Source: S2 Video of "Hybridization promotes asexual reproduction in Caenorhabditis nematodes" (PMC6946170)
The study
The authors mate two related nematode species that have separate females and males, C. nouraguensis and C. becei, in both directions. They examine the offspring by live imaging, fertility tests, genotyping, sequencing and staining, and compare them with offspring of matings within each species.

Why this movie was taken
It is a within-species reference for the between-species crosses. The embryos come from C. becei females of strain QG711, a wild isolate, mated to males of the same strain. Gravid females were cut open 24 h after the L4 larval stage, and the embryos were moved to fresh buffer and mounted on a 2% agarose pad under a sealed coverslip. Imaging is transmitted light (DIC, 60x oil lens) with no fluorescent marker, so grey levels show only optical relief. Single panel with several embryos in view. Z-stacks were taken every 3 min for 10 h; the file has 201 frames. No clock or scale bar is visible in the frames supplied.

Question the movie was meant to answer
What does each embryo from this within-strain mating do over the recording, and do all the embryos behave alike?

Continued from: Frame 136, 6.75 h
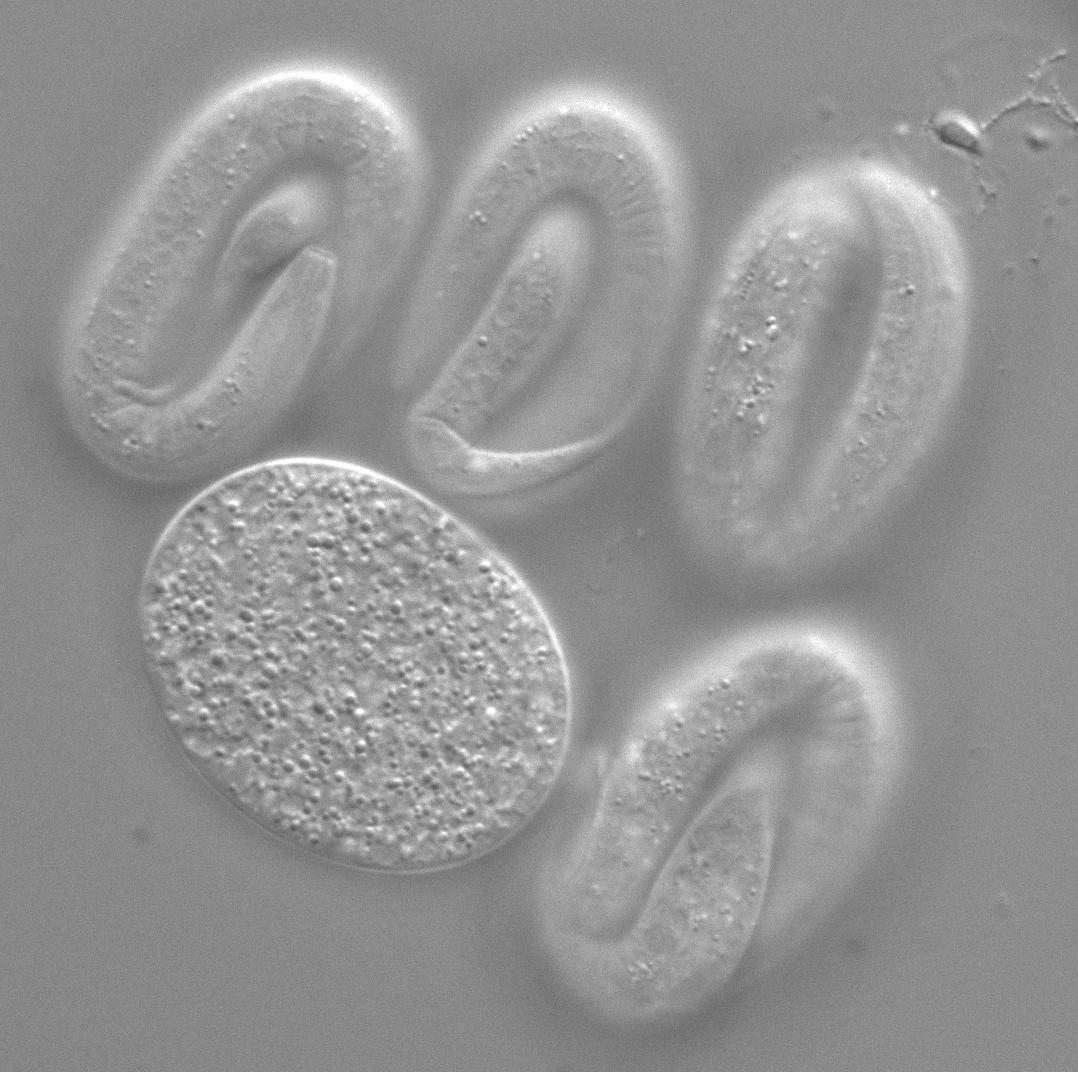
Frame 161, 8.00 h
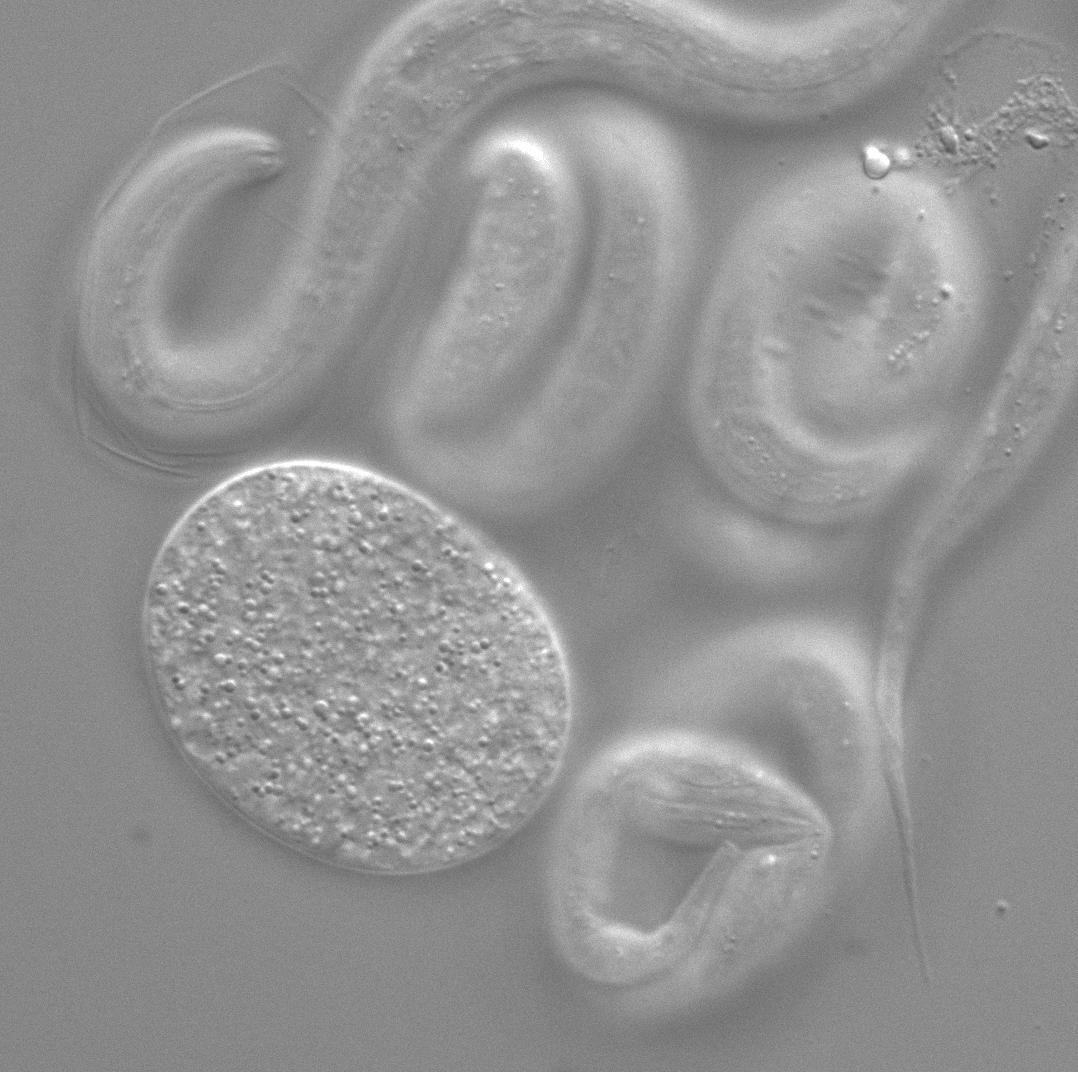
The leading embryo has completed the programme: the upper left worm hatches between 7.80 and 7.85 h, the first to do so. It is still tightly folded at 7.80 h, and one 3-minute step later only a thin, creased shell remains. In *C. elegans*, hatching is thought to combine enzymes that weaken the shell with the larva's own movements; here the worm changes posture right up to release, but the rupture itself is not captured. At 7.95 h two blunt ends, one with a distinct mouth, and a separate thinning tail lie outside the shells while the other three worms are still coiled. Three ends need at least two free larvae, so one probably crawled in from an egg outside the view. The larva curled within the empty shell at 8.00 h has therefore returned or entered, and may not be the one that left it.

The other three still roll within their shells. Transverse wrinkles come and go with bending, favouring compression of the body surface over fixed annuli. Longitudinal lines in the lower right worm may be stretched cuticle, perhaps with lateral ridges (alae). The fifth object is still uncleaved, with no worm inside.

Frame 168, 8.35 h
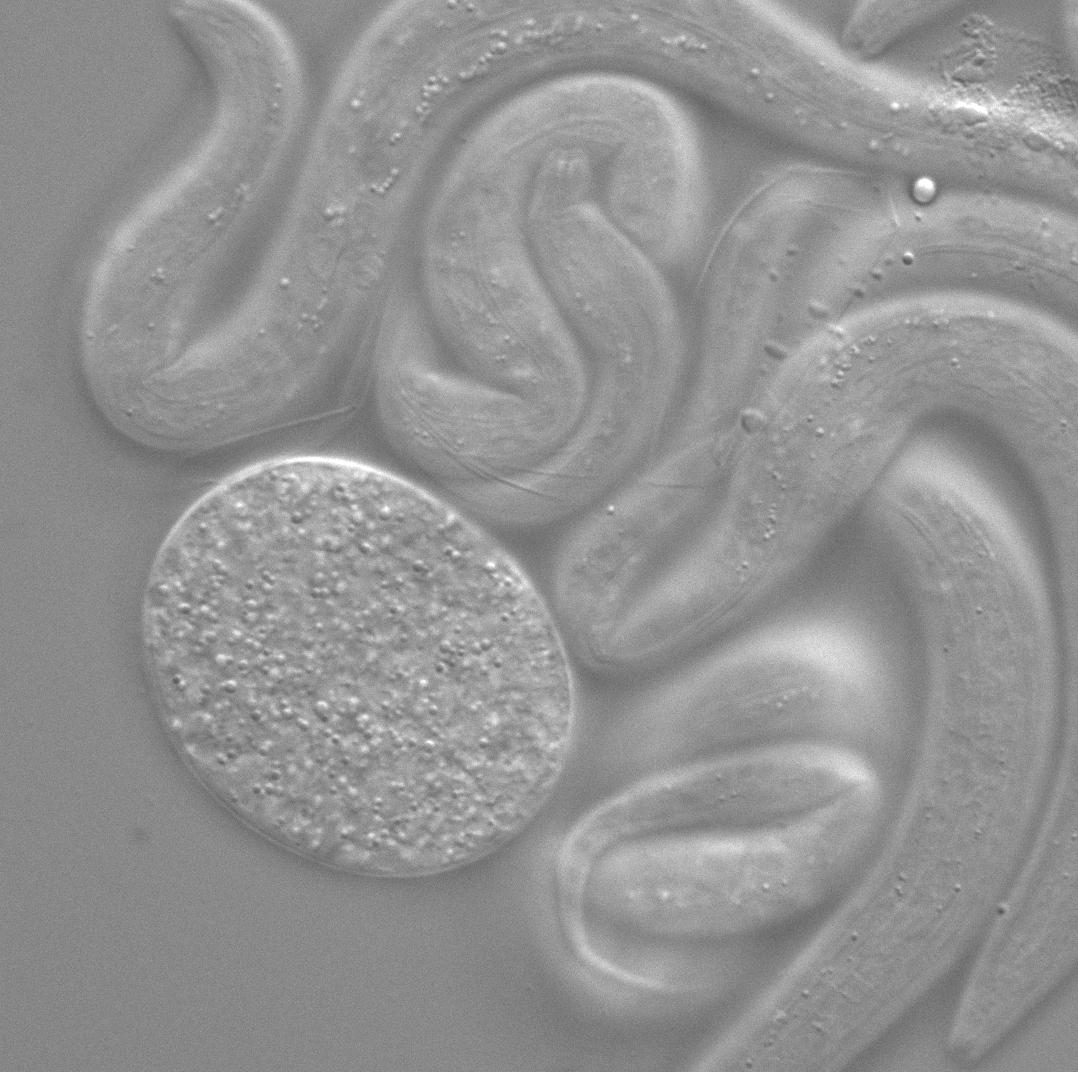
The right-hand embryo now appears to hatch too, only about half an hour after the leader. Its worm is still folded within its oval boundary at 8.30 h, but by 8.35 h a body runs out across that boundary and a thin shell edge remains behind. Body-wall muscle keeps carrying free larvae out of view and back between frames. At least two were already loose at 7.95 h, one of them probably from outside the view, so the many bodies and ends at 8.35 h do not themselves prove this hatching. The loss of the confined coil and the shell edge left in its place are the better evidence.

The middle worm remains tightly coiled and probably enclosed, its head now showing a distinct mouth region. The lower right worm still rolls within its shell. The fifth object stays uncleaved.

One correction: many short transverse marks over the right-hand worm stay in place as it moves and after it leaves, so these probably lie outside it and are not body wrinkles.

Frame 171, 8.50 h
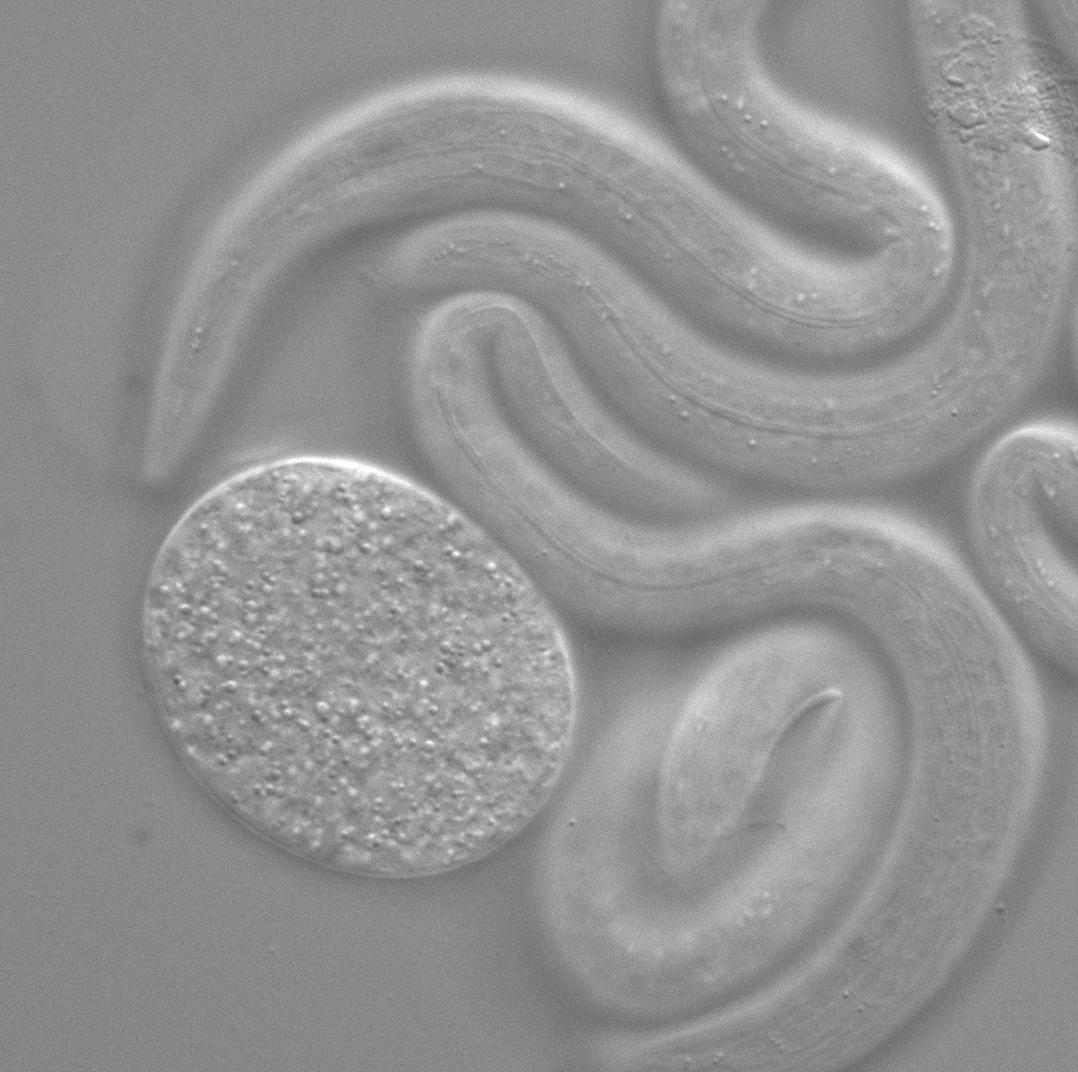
The middle worm has probably hatched as well, between 8.35 and 8.40 h. Its tight coil is gone in a single 3-minute step, and a body now crosses creased shell membranes where it lay. Three of the four developing embryos have therefore probably hatched, though crossing larvae cannot be matched individually to their shells. Free larvae now bend in smooth, alternating curves and change place at every view. In *C. elegans*, dorsal and ventral body-wall muscles alternate to make such waves, with the worm lying on its side. The fine paired lines along their flanks fit that side view: they are probably alae, cuticle ridges made by the lateral seam cells, as I suspected for the lower right worm.

That worm still re-coils within roughly the same oval while a free larva curves around it, so it is probably still enclosed.

The fifth object's granules stay in place, and its oval shape persists after its neighbours leave, so their crowding was not what held that shape. This suggests a covering of its own and fits an arrested egg, though an unfertilized oocyte remains possible.

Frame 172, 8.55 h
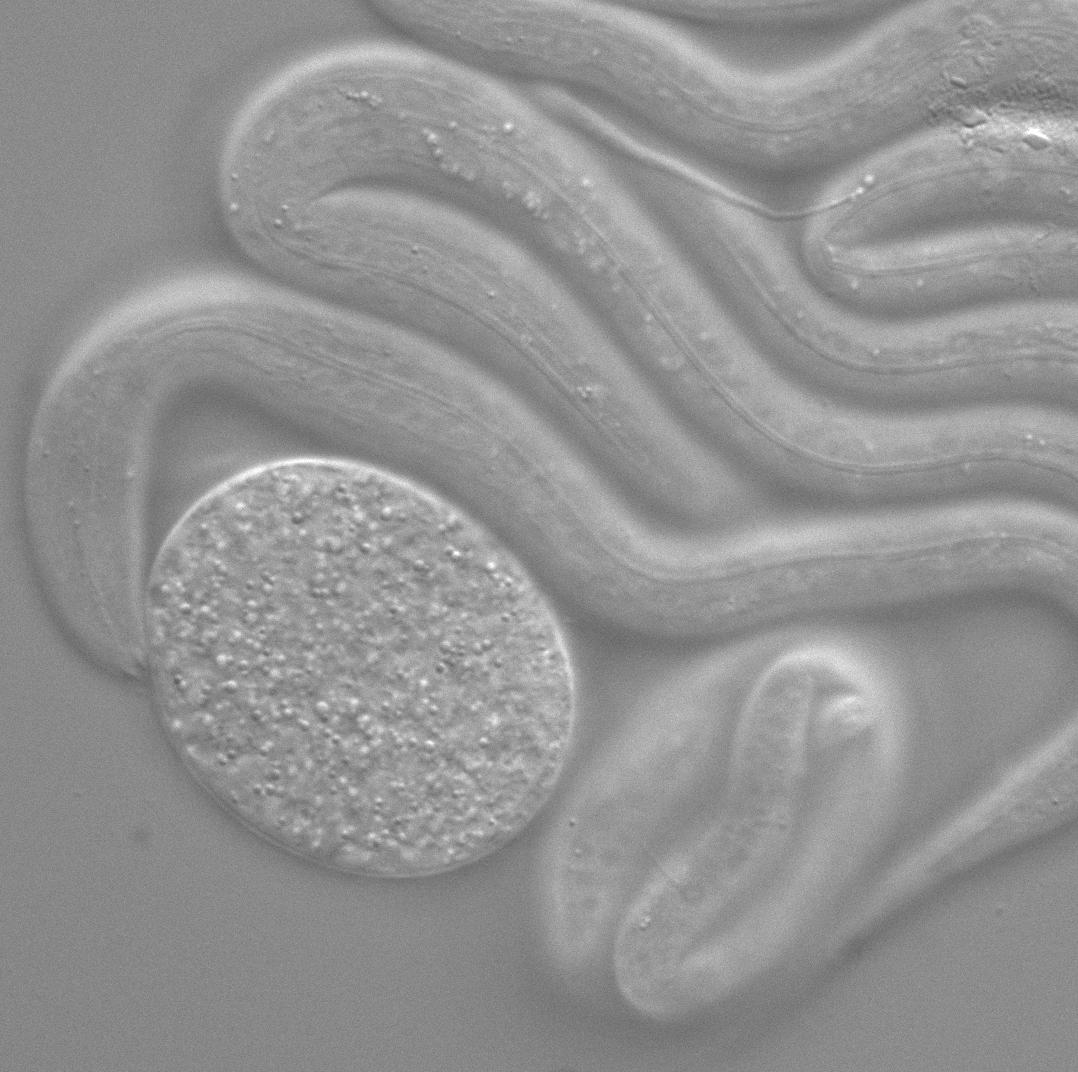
The free larvae keep crawling, driven by their body-wall muscles, while the lower right worm still turns inside its shell. Within 3 minutes every free body has a new position: one is bent back on itself in a hairpin, while neighbours lie side by side in matching curves. In *C. elegans*, crowded worms can align and coordinate their bending through contact, but this spacing cannot show timing, so here the nesting may simply reflect crowding under the coverslip. Paired flank lines follow these bends continuously, supporting alae. A fine, curved filament among them may be a larva's whip-like tail or the edge of an empty shell.

The lower right worm has re-folded within the same oval although the larva surrounding it has moved away, which strengthens the case that its shell still confines it.

The fifth object stays uncleaved and undented as a larva wraps around it, further weakening the soft-oocyte reading, although the larva may not press on it.

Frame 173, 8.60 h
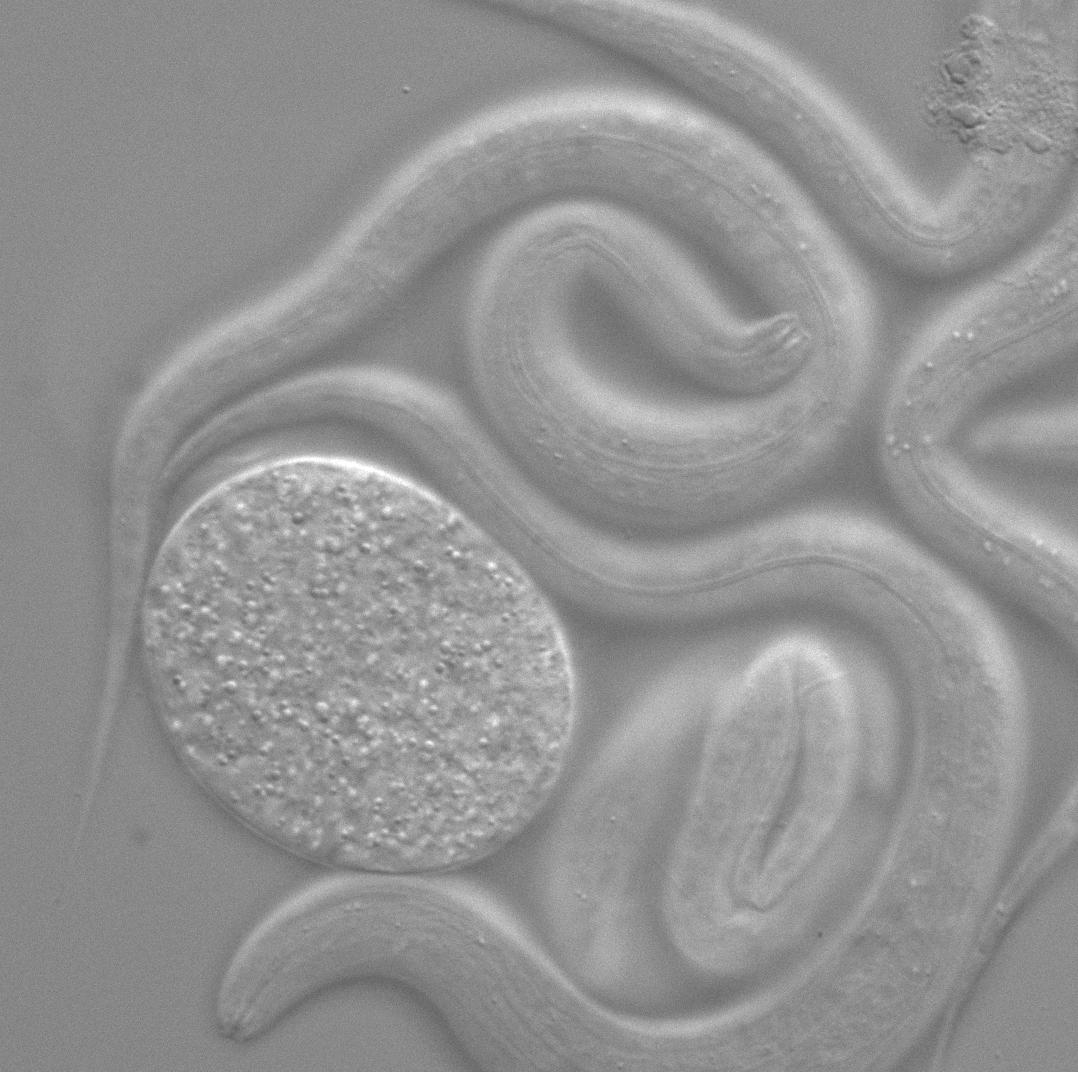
Body-wall muscle has swept the free larvae into new shapes, and two can now be followed almost from mouth to tail. One is wound into a spiral around its own head, with contraction probably sustained along the inner flank. Its length is roughly five times that of the uncleaved egg, a slim, complete body built from an egg of similar size. Its lips and mouth opening are distinct, although feeding movements cannot be judged at this interval. The second larva bends around the lower right embryo, its head reaching beneath the uncleaved egg.

The spiralled larva's tail thins to a whip beside that egg, which favours a tail over a shell edge for the filament at 8.55 h. At least one more tapering end is visible, and probably two. If they belong to separate animals, one may have entered from outside.

The lower right worm has re-folded within its oval again, so it is probably unhatched. The fifth egg remains uncleaved and undented.

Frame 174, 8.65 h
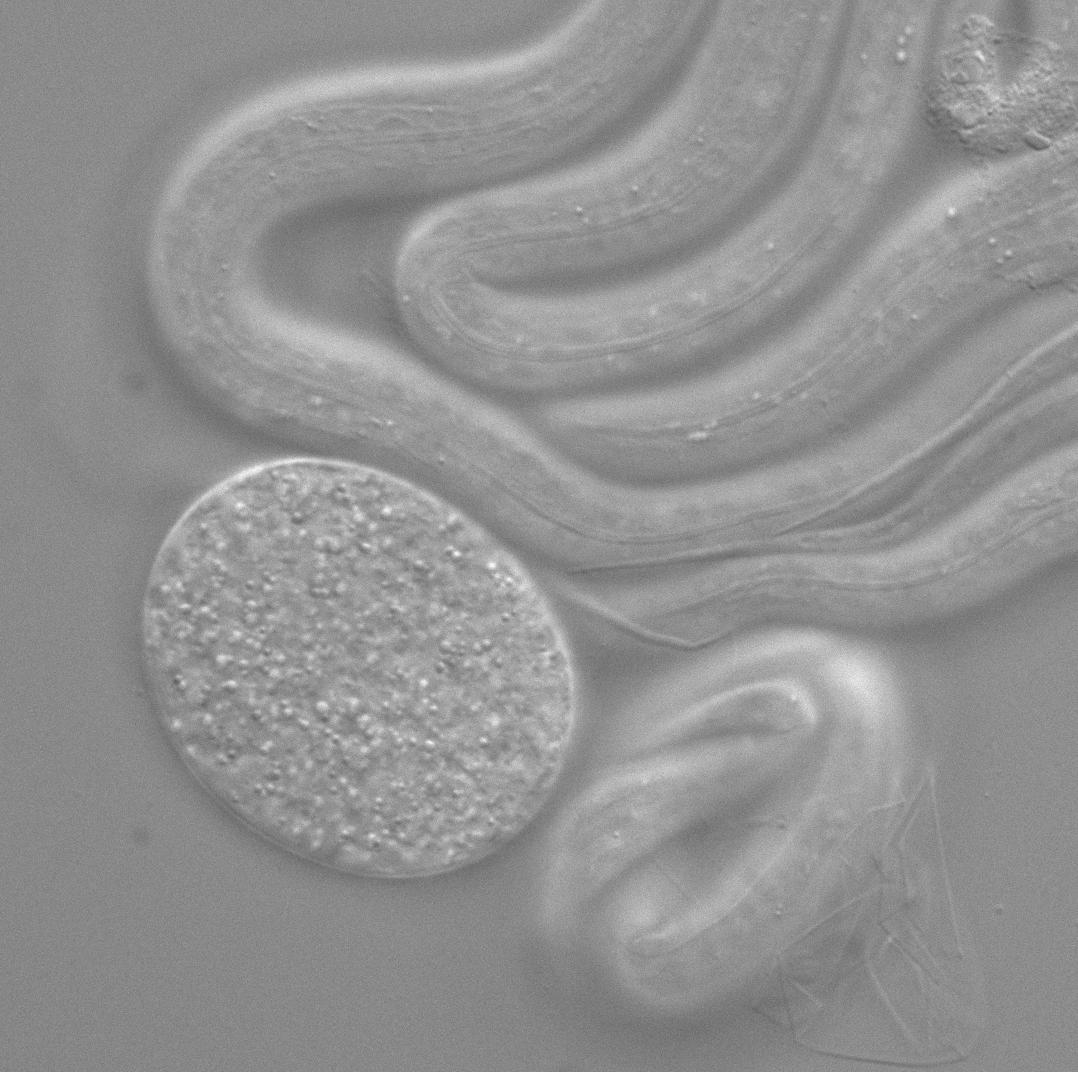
Body-wall muscle has carried the free larvae out of the spiral and the wrap of 8.60 h within 3 minutes. Several body lengths now lie in nested hairpins, close together but not traceable to individual animals. Fine paired lines, probably alae, follow even the tightest bend, as expected if flexible cuticle bends with the body. The lower right worm has lost its encircling neighbour yet has re-coiled within nearly the same oval, so its shell probably still holds it.

A thin, sharply creased membrane now lies beside that worm, where a larva's body lay before. Its angular folds suggest an empty eggshell layer, probably one left by a hatched neighbour and dragged or uncovered by crawling. It could instead be the worm's own shell beginning to collapse, but no body end has clearly escaped. The kinked filament near the uncleaved egg is more likely a shell crease than a tail. The egg itself remains unchanged.

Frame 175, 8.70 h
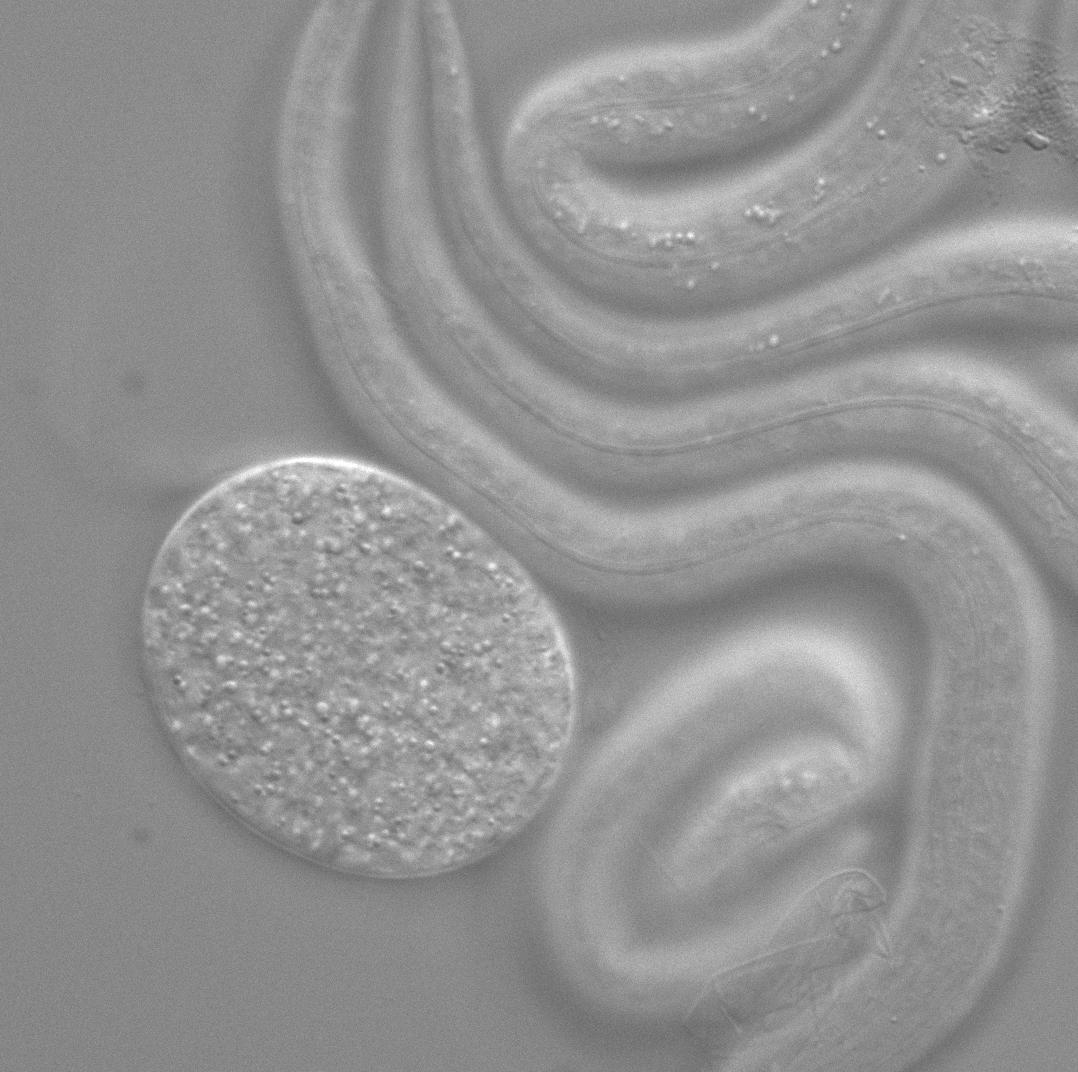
Body-wall muscle has drawn the free larvae out of most of their hairpins within 3 minutes, and three body lengths now run side by side in matching S-curves. Each narrows toward the same side, so these may be separate animals lying in parallel, although their ends leave the view and folds of one larva cannot be ruled out. The bends match along much of their length, which fits contact or crowding but still cannot show coordinated timing. Paired flank lines, probably alae, run along all three. Bright granules in the remaining hairpin are probably gut-cell stores.

The creased membrane has been crumpled against the lower right worm as a larva moves through the place where it lay. This supports a loose, empty shell over that worm's own collapsing shell. The worm itself has re-folded within nearly the same oval, so it is probably still unhatched. The kinked filament has gone, showing that it was movable, while the uncleaved egg is unchanged.

